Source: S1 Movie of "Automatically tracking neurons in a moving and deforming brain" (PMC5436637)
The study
The authors develop a computer pipeline to find and follow individual neurons in the head of freely crawling C. elegans, so that calcium activity can be read from each one.

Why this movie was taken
It is the example of the imaging data at different stages of the pipeline. The worm expresses nuclear red fluorescent protein (RFP, calcium-insensitive, used to locate neurons) and nuclear GCaMP6s in all neurons; the RFP signal is used here. The strain is not stated for this movie (the paper uses AML32 and AML14). Left: raw high-magnification RFP feed, with the imaging plane scanning up and down through the brain. Middle: maximum intensity projection of each volume after computational straightening along the worm's centerline. Right: neuron locations from the end of the pipeline, drawn over the raw middle plane of each volume; each colour is a different tracked neuron, not activity. A motorized stage follows the worm. About 33 slices per volume, 6 volumes per second; played at half speed, clock in seconds, 0 to 20 s. Light flashes are used to synchronize cameras. No scale bar.

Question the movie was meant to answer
How do the worm's head and its neurons move and change shape over time in the raw, straightened and tracked views?

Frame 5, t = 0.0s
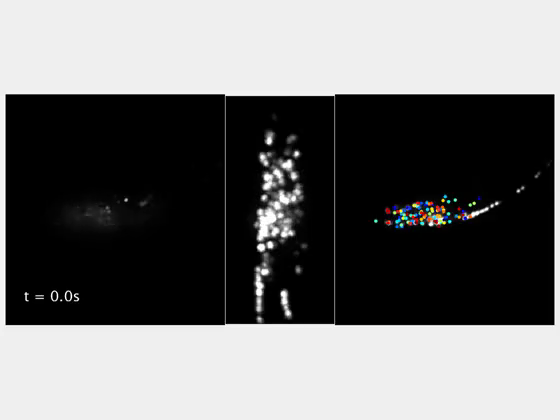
The head of *C. elegans* packs well over half of the animal's 302 neurons into ganglia around the pharynx and nerve ring, where sensory input is turned into commands for movement. Worms crawl lying on one side, with body-wall muscles contracting alternately on the dorsal and ventral sides, so each bend also carries and deforms the brain. RFP in every neuronal nucleus reports where the neurons are, whatever their calcium level, and the experiment asks whether each cell can keep its identity through this motion.

At this moment the head is nearly straight, with its nuclei in an elongated cluster tapering to sparse cells near the nose. Behind it, a single file of nuclei, most likely ventral cord motor neurons, follows a gentle body curve. If so, the ventral side is the outside of that curve and the body there is bent dorsally. The raw plane catches only a few sharp nuclei because it cuts one depth of a three-dimensional brain. The straightened projection gathers the whole depth, showing crowded ganglia narrowing into the cord; the short second row beside it is of uncertain identity. One frame cannot show whether the worm is moving forward, reversing or pausing.

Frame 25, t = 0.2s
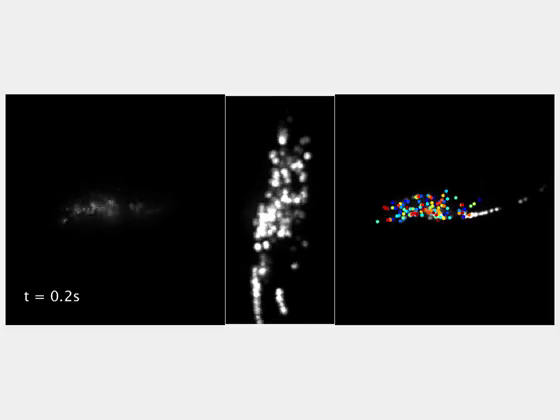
The worm is starting to bend its head ventrally while the dorsal curve behind it eases. In the tracked view, the mid-head nuclei now arch away from the cord side while the nose neurons hold nearly the same place, and the cord nuclei behind lie along a flatter line. This assumes that the single file is the ventral cord. Ventral muscle in the head is probably shortening while dorsal muscle relaxes, the alternation that drives crawling, though one step between volumes cannot separate a propagating wave from a small head swing.

In the straightened view, the front ganglia lean away from the cord side, the direction opposite to the bend, so this probably reflects imperfect straightening more than neurons shifting within the head. As the raw scan crosses the body, the short second row comes into focus alone, before the cord and ganglia. It therefore lies at a different depth, nearer one lateral face, and is probably not part of the cord.

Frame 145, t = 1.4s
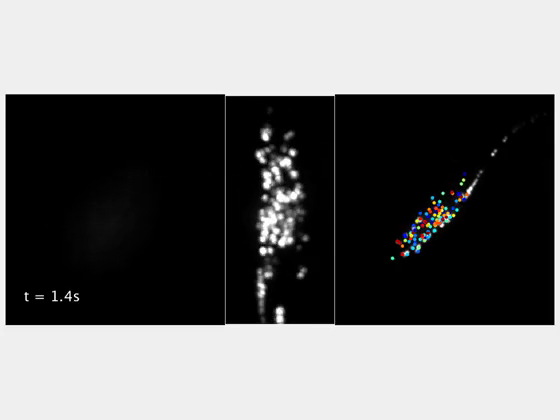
The worm carries its ventral head bend through to a peak and then unwinds it, while the same curvature appears farther back, as expected of a body wave travelling tailward during forward crawling. In the tracked view the nose neurons swing ventrally, ease slightly near 0.8 s, and curl most tightly at 1.2 s. By 1.4 s the head is nearly straight and the cord behind it curves ventrally. Ventral muscle contraction has probably passed from head to body as dorsal head muscle took over. The stage follows the worm, so forward travel itself cannot be read here.

Tracked neurons keep their relative order, with the same cells leading at the nose, so the brain bends without its nuclei mixing. The front ganglia's lean disappeared as the bend deepened, which supports a straightening artifact. At 1.4 s the short second row sits farther back relative to the ganglia, perhaps because the outer side of the bend is stretched, although a centerline error could do the same.

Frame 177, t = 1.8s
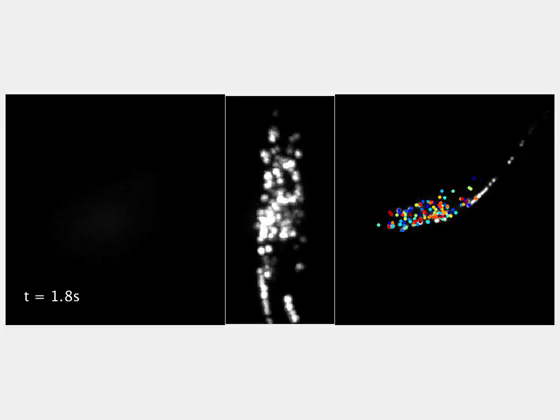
The worm now swings its head to the dorsal side, starting the opposite half of the bending cycle. In the tracked view the ganglia turn away from the cord side, modestly at 1.6 s and more sharply by 1.8 s, and the bend is clearest at the neck, where the cord runs along its outer edge. The earlier ventral curve has moved toward the far end of the visible cord, as expected if the wave is still travelling tailward. Dorsal head muscle is probably shortening as ventral muscle relaxes; other work points to SMD and RMD head motor neurons in such alternation, but RFP does not report their activity.

In the straightened view, the short second row moves forward relative to the ganglia. It lies toward the dorsal side, now the inside of the bend, so this fits the earlier idea of tissue stretching outside and shortening inside. Both the row and cord also tilt, however, so straightening error may contribute.

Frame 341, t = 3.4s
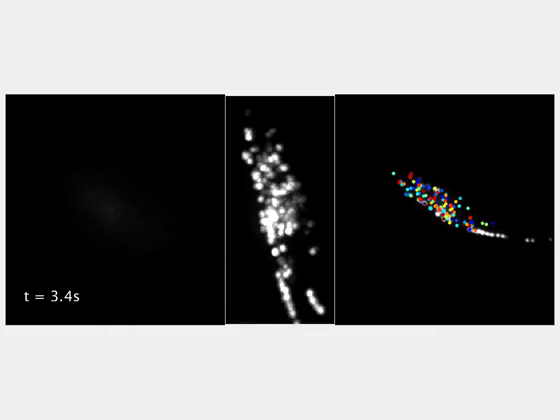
The worm swings its head on to the dorsal side, then nearly holds that heading while the body follows it round. In the tracked view the ganglia rotate about 45° between 1.8 and 2.6 s. The nose eases slightly ventrally near 2.8 s, and the head's heading then changes little up to 3.4 s. The cord behind the neck swings through about 55° in the same direction, most of it before 2.8 s, so the neck bend eases as the body catches up, with the cord still on its outer side. By 3.4 s the cord lies close to the direction the head had around 2.3-2.5 s, so the body seems to follow the head's path, as in forward crawling. Dorsal contraction probably strengthened and then levelled off in the head as successive body segments entered the curve.

The tracked neurons keep their order through the turn. In the straightened view at 3.4 s, the ganglia, cord and second row tilt together, which points to centerline error. The second row also shifts back and forth by similar amounts while the dorsal bend persists, so its earlier movement was weak evidence for stretching and shortening of tissue.

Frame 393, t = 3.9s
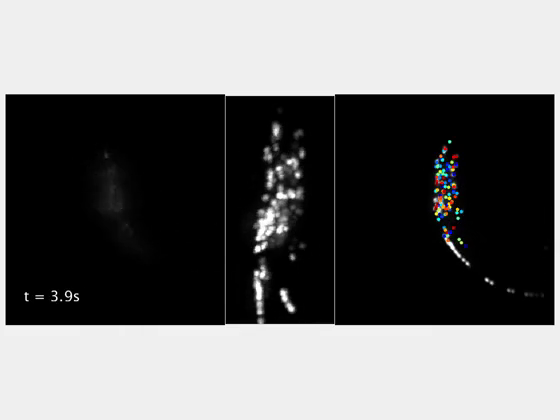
The worm sharply deepens its dorsal bend instead of unwinding it. In the tracked view the ganglia rotate about 55° toward the dorsal side in half a second, mostly after 3.6 s, several times faster than in the preceding stretch. The cord just behind the neck turns about 40°, while the farthest visible cord changes direction much less, so this is true bending and not the whole animal pivoting. Dorsal muscles in the head and neck are probably shortening strongly, with ventral muscles relaxed. This could be a steep forward turn or a deep reorientation; the movement alone does not separate them.

The same cell still leads at the nose and the neurons keep their order, so the brain is carried around the curve without mixing. In the straightened view, the second row stays nearly level with the same part of the cord despite the deeper bend, further weakening the stretching idea. The whole-head tilt returns briefly at 3.7 s, again pointing to centerline error.

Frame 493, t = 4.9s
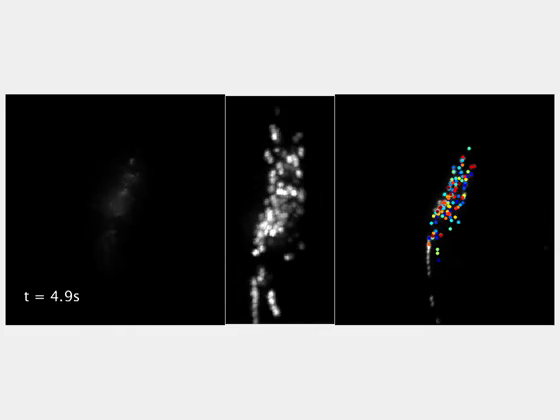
The worm unwinds the steep dorsal bend, then bends its head dorsally again without a ventral swing of similar size between. By 4.2 s the cord, strongly curved at 3.9 s, has nearly straightened behind the ganglia by swinging about 20° dorsally, while the nose has turned only slightly ventrally. The bend is thus lost mostly because the body catches up with the head. Around 4.6 s the head turns back, and by 4.9 s it points about 20-25° dorsally of the cord. Dorsal neck muscle has probably relaxed and then shortened again.

The cord at 4.9 s lies close to the head's direction at 3.9 s, which favours forward turning, with the body following the head, over a deep reorientation.

Three tracked cells beside the cord, probably in the second row, keep their order and stay dorsal, so the worm has not rolled over. Their spacing from the cord stays similar, so the row's narrower gap in the straightened view at 4.9 s is probably centerline error.

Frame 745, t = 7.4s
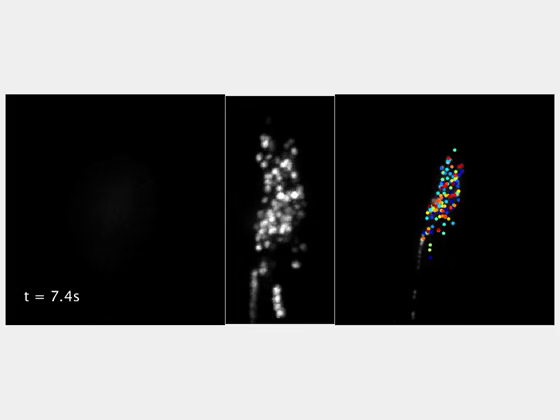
The worm's body follows the last dorsal turn, its head makes a shallow ventral swing, and then it bends gently dorsally again. In the tracked view, the cord has swung into line with the ganglia by 5.8 s, close to the head's heading at 4.9 s. The nose starts ventrally around 6.2 s and the ganglia follow through 7.0 s. By then the cord is turning toward this new heading too, which again fits forward crawling. By 7.4 s the head points about 10° dorsally of the cord. These turns are smaller and slower than before 4.9 s, so dorsal and ventral head muscles are probably alternating with less force or greater overlap.

The nuclei keep their order, but at 7.0 s the nose neurons and second row lie about 10-15% closer together in the tracked view, with the head also about 10% shorter in the straightened view. By 7.4 s little more than half of this has reversed in the tracked view, so the head stays somewhat shorter than around 6 s. Because both views agree, centerline error alone is unlikely; the head may have tilted in depth, or muscles on both sides shortened together.

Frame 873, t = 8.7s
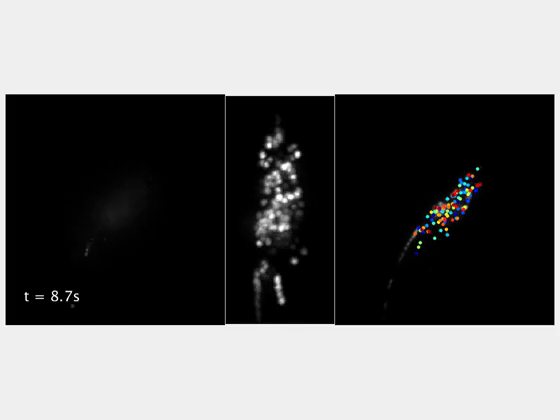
The worm deepens its gentle dorsal turn, then holds the head's heading while the bend spreads back into the body. In the tracked view the ganglia rotate about 25° dorsally, nearly all by 8.3 s. The cord behind the neck lags until about 8.1 s, so the neck is then most sharply bent. The near cord swings dorsally mainly between 8.1 and 8.5 s, and the farther cord turns less, leaving a smooth curve with the cord on its outer side. This head-to-tail delay again fits forward crawling. Dorsal contraction has probably spread from neck to body; in other work, B-type motor neurons sense bending in front and drive the segment behind to match, but their activity is not shown here.

In the straightened view the second row shifts forward at 8.1 s, back at 8.3 s, then forward again. The tracked cells probably belonging to it stay nearly fixed relative to the neck, so this is probably straightening error, not tissue movement.

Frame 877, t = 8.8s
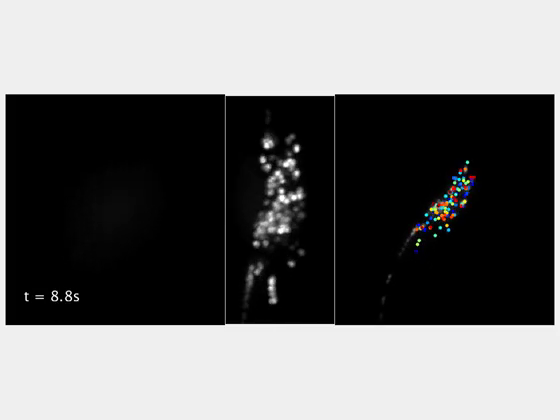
The worm begins to swing the front of its head back toward the ventral side while its neck and body keep the dorsal curve. In the tracked view the nose and front ganglia turn about 10° ventrally, whereas the neck cells and the three cells probably belonging to the second row stay nearly in place. The cord also keeps almost the same curve, so the head is flexing in front of the neck and the animal is not pivoting as a whole. Ventral head muscle is probably starting to shorten as dorsal muscle there relaxes, while dorsal contraction persists farther back. A single volume step cannot tell whether this starts a ventral half-cycle or is a brief head swing.

In the straightened view the nose tip leans toward the cord side, matching this bend, so the centerline may not have fully followed it. The cord and second row shift the same way, which is probably straightening error because their tracked or raw counterparts barely move.

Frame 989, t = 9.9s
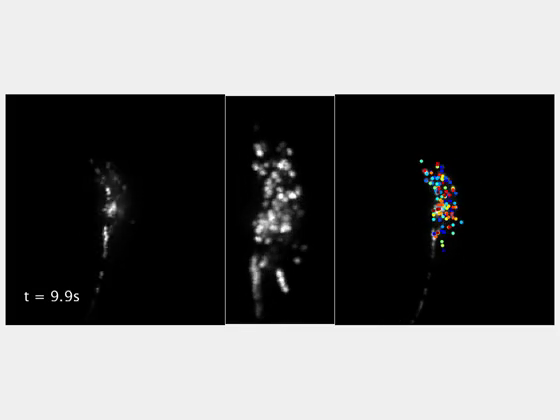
The ventral swing begun at 8.8 s grows into a full ventral half-cycle, which argues against a brief head movement. In the tracked view the ganglia rotate about 45° ventrally overall, quickly until 9.1 s and then more slowly, before the nose is sharply curled at 9.8-9.9 s. The near cord lags: it barely turns before 9.1 s, is almost in line with the farther cord around 9.5 s, and then curves ventrally behind the neck. This delay again fits forward crawling. Ventral contraction has probably spread from head to neck as dorsal muscle relaxed, then strengthened at the front late in the swing.

The ganglia also become about 10-15% shorter along their own curve in the tracked view, and slightly shorter and broader in the straightened view. Dorsal and ventral muscles may be shortening together, or the head may be tilting in depth; the views cannot separate these.

The nuclei keep their broad order with the same leading cell, and the three probable second-row cells stay dorsal of the cord, so the worm has reversed its bend without rolling. In the straightened view the front ganglia still lean ventrally at 9.9 s, probably because the centerline does not fully follow the curled nose.

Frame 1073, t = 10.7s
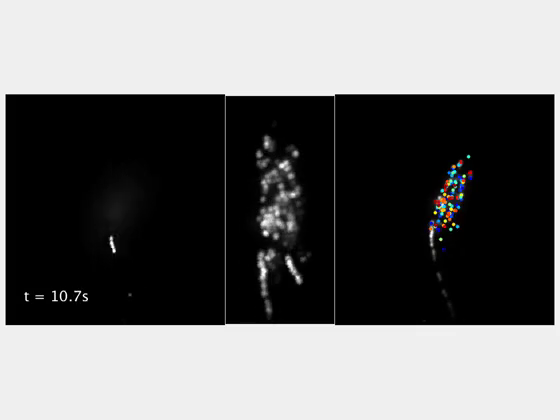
The worm ends its ventral half-cycle and throws its head into a new dorsal bend while the ventral curve moves into the body. In the tracked view the nose curls slightly further ventrally at 10.0 s, uncurls sharply by 10.2 s, then swings clearly dorsal by 10.7 s, turning the ganglia about 45° overall. The visible cord turns the opposite way, mostly by 10.3 s, coming close to the head's 10.0 s heading, so the body again follows the head as in forward crawling. By 10.7 s the cord just behind the neck has begun turning back dorsally after the head. Dorsal head muscle has probably taken over while ventral contraction moved tailward.

At 10.7 s the raw plane shows the second row alone, at the position of the tracked cells dorsal of the cord, which strengthens their assignment to it. The row's forward shift in the straightened view has no clear counterpart in those cells, so straightening error is again likely.

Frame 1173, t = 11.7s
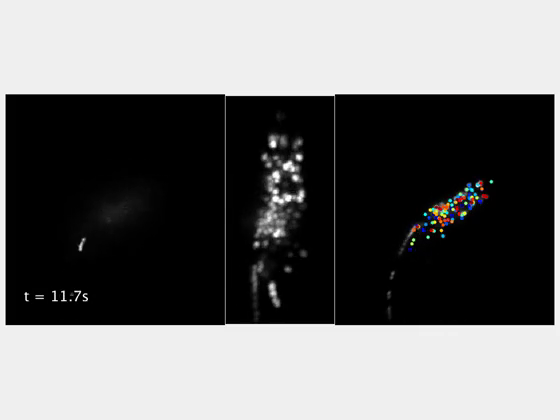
The worm interrupts its dorsal bend with a short ventral swing, then bends its head dorsally much more strongly. In the tracked view the ganglia turn slightly dorsally by 10.9 s, swing back about 20° by 11.2 s, then rotate about 40° dorsally, fastest between 11.4 and 11.6 s. The cord keeps swinging dorsally even during the head's reversal, almost lining up with the ganglia at 11.2 s, so the earlier bend was still spreading tailward, again as in forward crawling. Dorsal head muscle probably relaxed briefly and then shortened harder, as around 4.2-4.9 s.

The nuclei keep their order, but from 11.2 to 11.7 s the neuron cluster becomes about 10-15% longer in the tracked view, regaining most of the length lost by 9.9 s. The straightened view agrees in direction, with a cluster about 5% longer and visibly slimmer, so centerline error alone is unlikely. Muscles on both sides may have relaxed together, letting the head extend, or the head may have levelled from a tilt in depth; the views cannot separate these.

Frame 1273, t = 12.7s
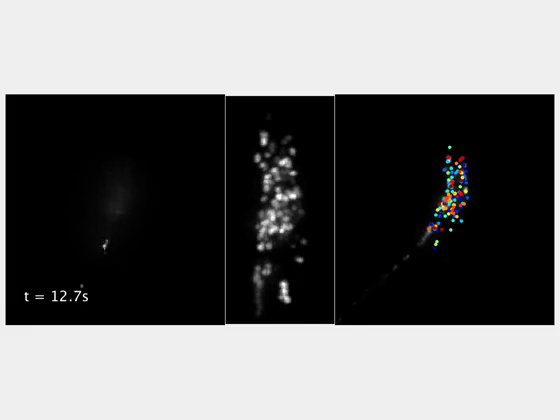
The worm ends its strong dorsal bend and swings its head into a new ventral half-cycle. In the tracked view the ganglia turn slightly further dorsally by 11.9 s and barely change direction to 12.0 s. The nose then flexes ventrally first, and the head rotates about 55° by 12.7 s. Meanwhile the cord keeps turning dorsally, and its part behind the neck lines up with the head's earlier heading around 12.2 s. It then swings ventrally after the head, while the farther cord loses most of its dorsal curve. This head-to-tail order again fits forward crawling, with ventral contraction probably replacing dorsal contraction from the front.

The nuclei keep their order. The second row stays dorsal but lies closest to the cord near 12.0 s and clearly farther away by 12.7 s in both views, so straightening error alone is unlikely. A slight roll about the long axis could change this projected gap without reversing the sides.

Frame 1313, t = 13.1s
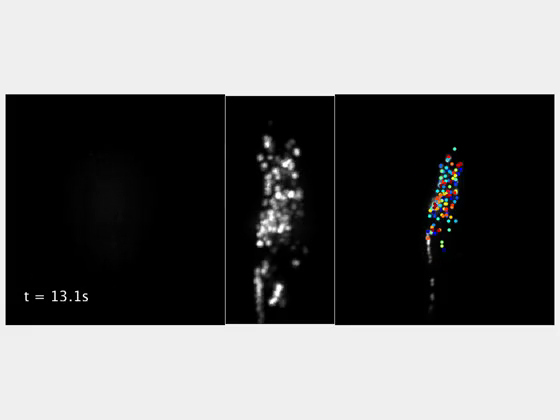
The worm carries its ventral half-cycle to a curled nose, then throws its head into a new dorsal bend while the ventral turn travels into the body. In the tracked view the ganglia rotate about 20° ventrally by 12.8 s, and the front curls most; by 13.1 s they have turned back about 25° and lean dorsally of the cord. The straightened projection goes blank, probably from a synchronization flash, and the tracked volume repeats, but the raw scan still shows ventrally arched ganglia around 12.9-13.0 s, so the reversal is probably late and quick. The cord keeps turning ventrally throughout, the part behind the neck first and the farther part by 13.1 s, ending close to the head's 12.7-12.8 s heading. This again fits forward crawling, with dorsal head muscle probably taking over as ventral contraction moves tailward.

The nuclei keep their broad order. The tracked second-row cells come about half as close to the cord at 12.8 s and are as far out again by 13.1 s, while the row tilts toward the cord in the straightened view only at 13.1 s. The two views therefore disagree, so neither change is firm evidence of a roll; straightening error and motion during the scan could both contribute.

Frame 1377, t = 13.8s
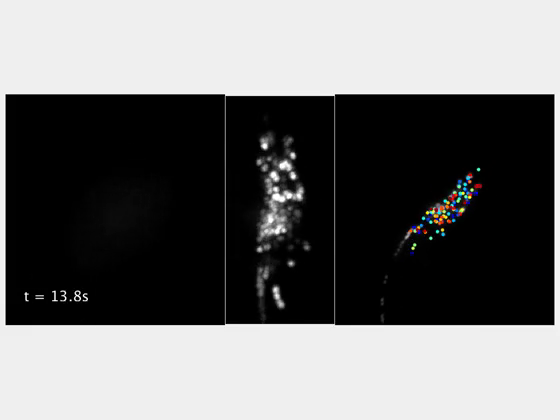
The worm drives its new dorsal bend to a likely peak, while the bend starts spreading from neck to body. In the tracked view the ganglia rotate about 30° dorsally, nearly all by 13.6 s. They then hold their heading, with the front cells perhaps easing slightly ventrally by 13.8 s. The cord behind the neck lags, turning mostly after 13.4 s to approach the head's heading at 13.3-13.4 s. The farther cord keeps turning ventrally until about 13.4 s before swinging dorsally, so the old ventral half-wave leaves as the new dorsal one enters. This again fits forward crawling, with dorsal contraction probably passing from head to neck and body.

The nuclei keep their order. The tracked second-row cells alternately approach and move away from the cord between successive volumes, too regularly to suggest roll. Opposite scan directions probably sample the moving layers at different moments, which may also explain some earlier back-and-forth shifts.

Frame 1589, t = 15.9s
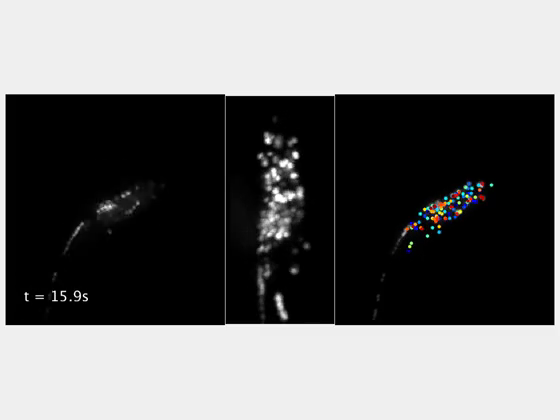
The worm completes a whole bending cycle, from dorsal through ventral and back to strongly dorsal, in a little under 2 s. The ganglia turn about 20° further dorsally by 14.3 s, so 13.8 s was a pause and not the dorsal peak. The nose then flexes ventrally first, at 14.5 s, and is tightly curled by 14.8 s while the cord is still swinging dorsally and straightening. By 15.5 s the cord has swung ventrally toward the nose's earlier heading, while the head is already turning dorsally. At 15.9 s the head is strongly dorsal and the near cord is beginning to follow.

With strong dorsal bends near 12.0, 14.3 and 15.9 s, the head now oscillates at roughly 0.5 Hz, regular enough to suggest rhythmic dorsal-ventral muscle alternation travelling tailward, not isolated steering swings. The cycles are not identical, though: the first takes about 2.4 s and the second about 1.6 s. The delay from head to cord again fits forward crawling.

The nuclei keep their broad order and the same leading cell. The second row stays dorsal, so the brain bends and recovers without rolling over.

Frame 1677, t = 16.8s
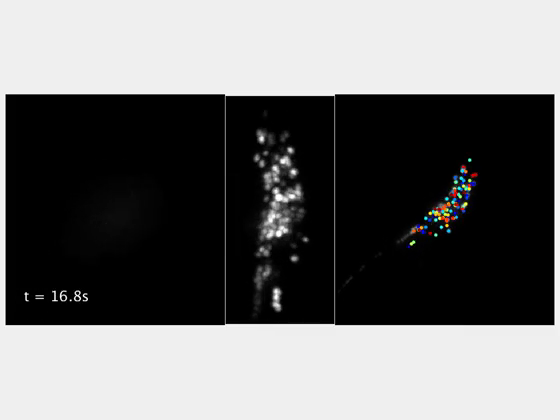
The worm finishes its dorsal swing and starts another ventral half-cycle, about 2 s after the flexion near 14.5 s, which supports a rhythmic head oscillation near 0.5 Hz. In the tracked view the ganglia turn about 10° further dorsally by 16.0 s, then stay close to that heading until about 16.3 s. The nose neurons then flex ventrally ahead of the rest, and by 16.8 s the front half curls clearly toward the cord side. Meanwhile the cord swings dorsally and straightens. Its part behind the neck nears the head's 15.9-16.2 s heading by about 16.5 s and has only just begun to turn back by 16.8 s, and the farther cord turns later. This head-to-tail delay again fits forward crawling, with ventral head muscle probably shortening while dorsal contraction is still passing into the body.

The nuclei keep their broad order and leading cell. The tracked second-row cells turn with the cord at a nearly unchanged gap, so there is no sign of roll. In the straightened view the front leans ventrally at 16.8 s, probably because the centerline incompletely follows the curl.

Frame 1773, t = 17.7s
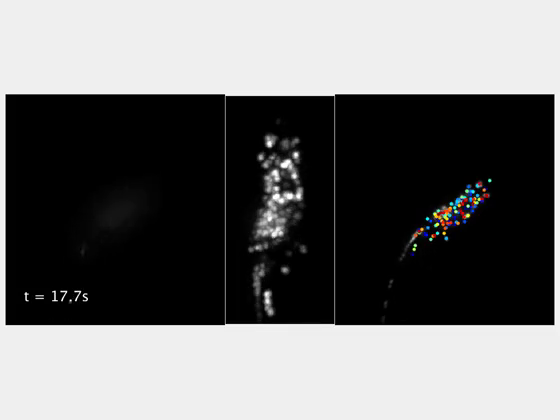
The worm ends its ventral half-cycle and throws its head into another strong dorsal bend, about 1.8 s after the one at 15.9 s, which further supports a rhythm near 0.5 Hz. In the tracked view the rest of the ganglia follow the nose ventrally by 16.9 s, and the front has uncurled by 17.2 s. The ganglia then rotate about 25° dorsally, nearly all of it in one quick step around 17.4-17.5 s, and nearly hold that heading at 17.7 s.

Meanwhile the farther cord swings about 40° ventrally by 17.6 s, while the cord just behind the neck already turns back dorsally after 17.4 s. The old ventral wave is thus still moving into the body as the new dorsal one enters, again fitting forward crawling. Dorsal contraction is probably passing from head to neck.

The nuclei keep their broad order. The second row stays dorsal, inside the neck bend. It lies closer to the cord at 17.7 s in both the straightened and tracked views, so straightening error alone is unlikely; motion during the scan or a slight roll could narrow the gap.

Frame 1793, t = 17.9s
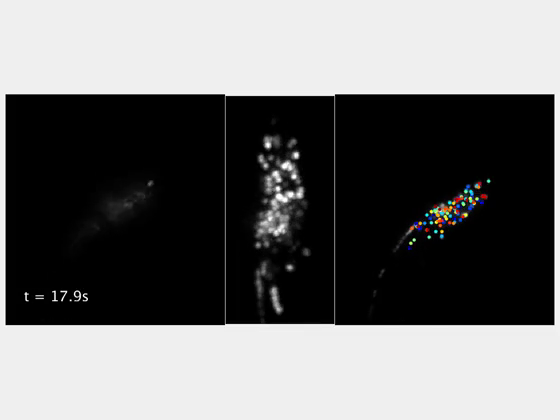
The worm turns its strong dorsal bend slightly further while its head nearly holds course. In the tracked view the nose neurons barely move and the ganglia turn only about 5° further dorsally. The cord behind the neck turns the same way by about 5-8°, so the neck bend is kept and the body is beginning to take up the head's heading. Dorsal contraction is therefore probably slowing in the head as it spreads tailward, as after the earlier dorsal bends and as expected in forward crawling. It is too early to say whether this is the dorsal peak, because no ventral nose flexion has appeared.

The nuclei keep their order and leading cell. The second row moves away from the cord again in both the tracked and straightened views. Such a quick return fits sampling of the moving layers at different moments better than a lasting roll. The row stays dorsal, so the worm has not turned over.

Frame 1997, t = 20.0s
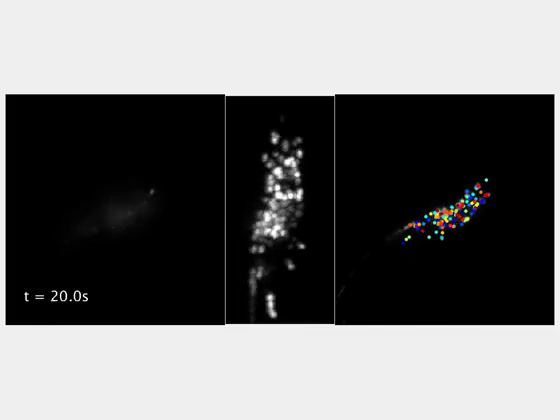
The worm completes another bending cycle and begins the next ventral swing. The nose flexes ventrally by 18.2 s, showing that the dorsal peak came near 17.9 s. The ganglia then rotate to about 30° ventral of their 17.9 s heading by 18.6 s, with the front curled most. They swing back dorsally by about 40° through 19.6-19.8 s, and at 20.0 s the nose flexes ventrally again, about 1.8 s after the last flexion. This further supports a head rhythm near 0.5 Hz.

The cord behind the neck swings dorsally until about 18.3-18.5 s and has turned ventrally by 18.6 s, while the farther cord is still finishing its dorsal swing. The near cord reaches the head's earlier heading by 18.8-19.0 s, then follows the new dorsal bend from the neck backward by 20.0 s. Alternating dorsal-ventral contraction is therefore probably still travelling tailward, as in forward crawling.

The nuclei keep their broad order and leading cell. In the straightened view the second row lies over the cord near 18.3-18.5 s and is dorsal again by 18.6 s, while the tracked cells stay dorsal throughout; this is probably straightening error, perhaps with a slight roll, and the worm has not turned over. The straightened ganglia and cord slant together at 20.0 s, with the front leaning away from the ventrally flexing nose, so straightening error is likely there too.

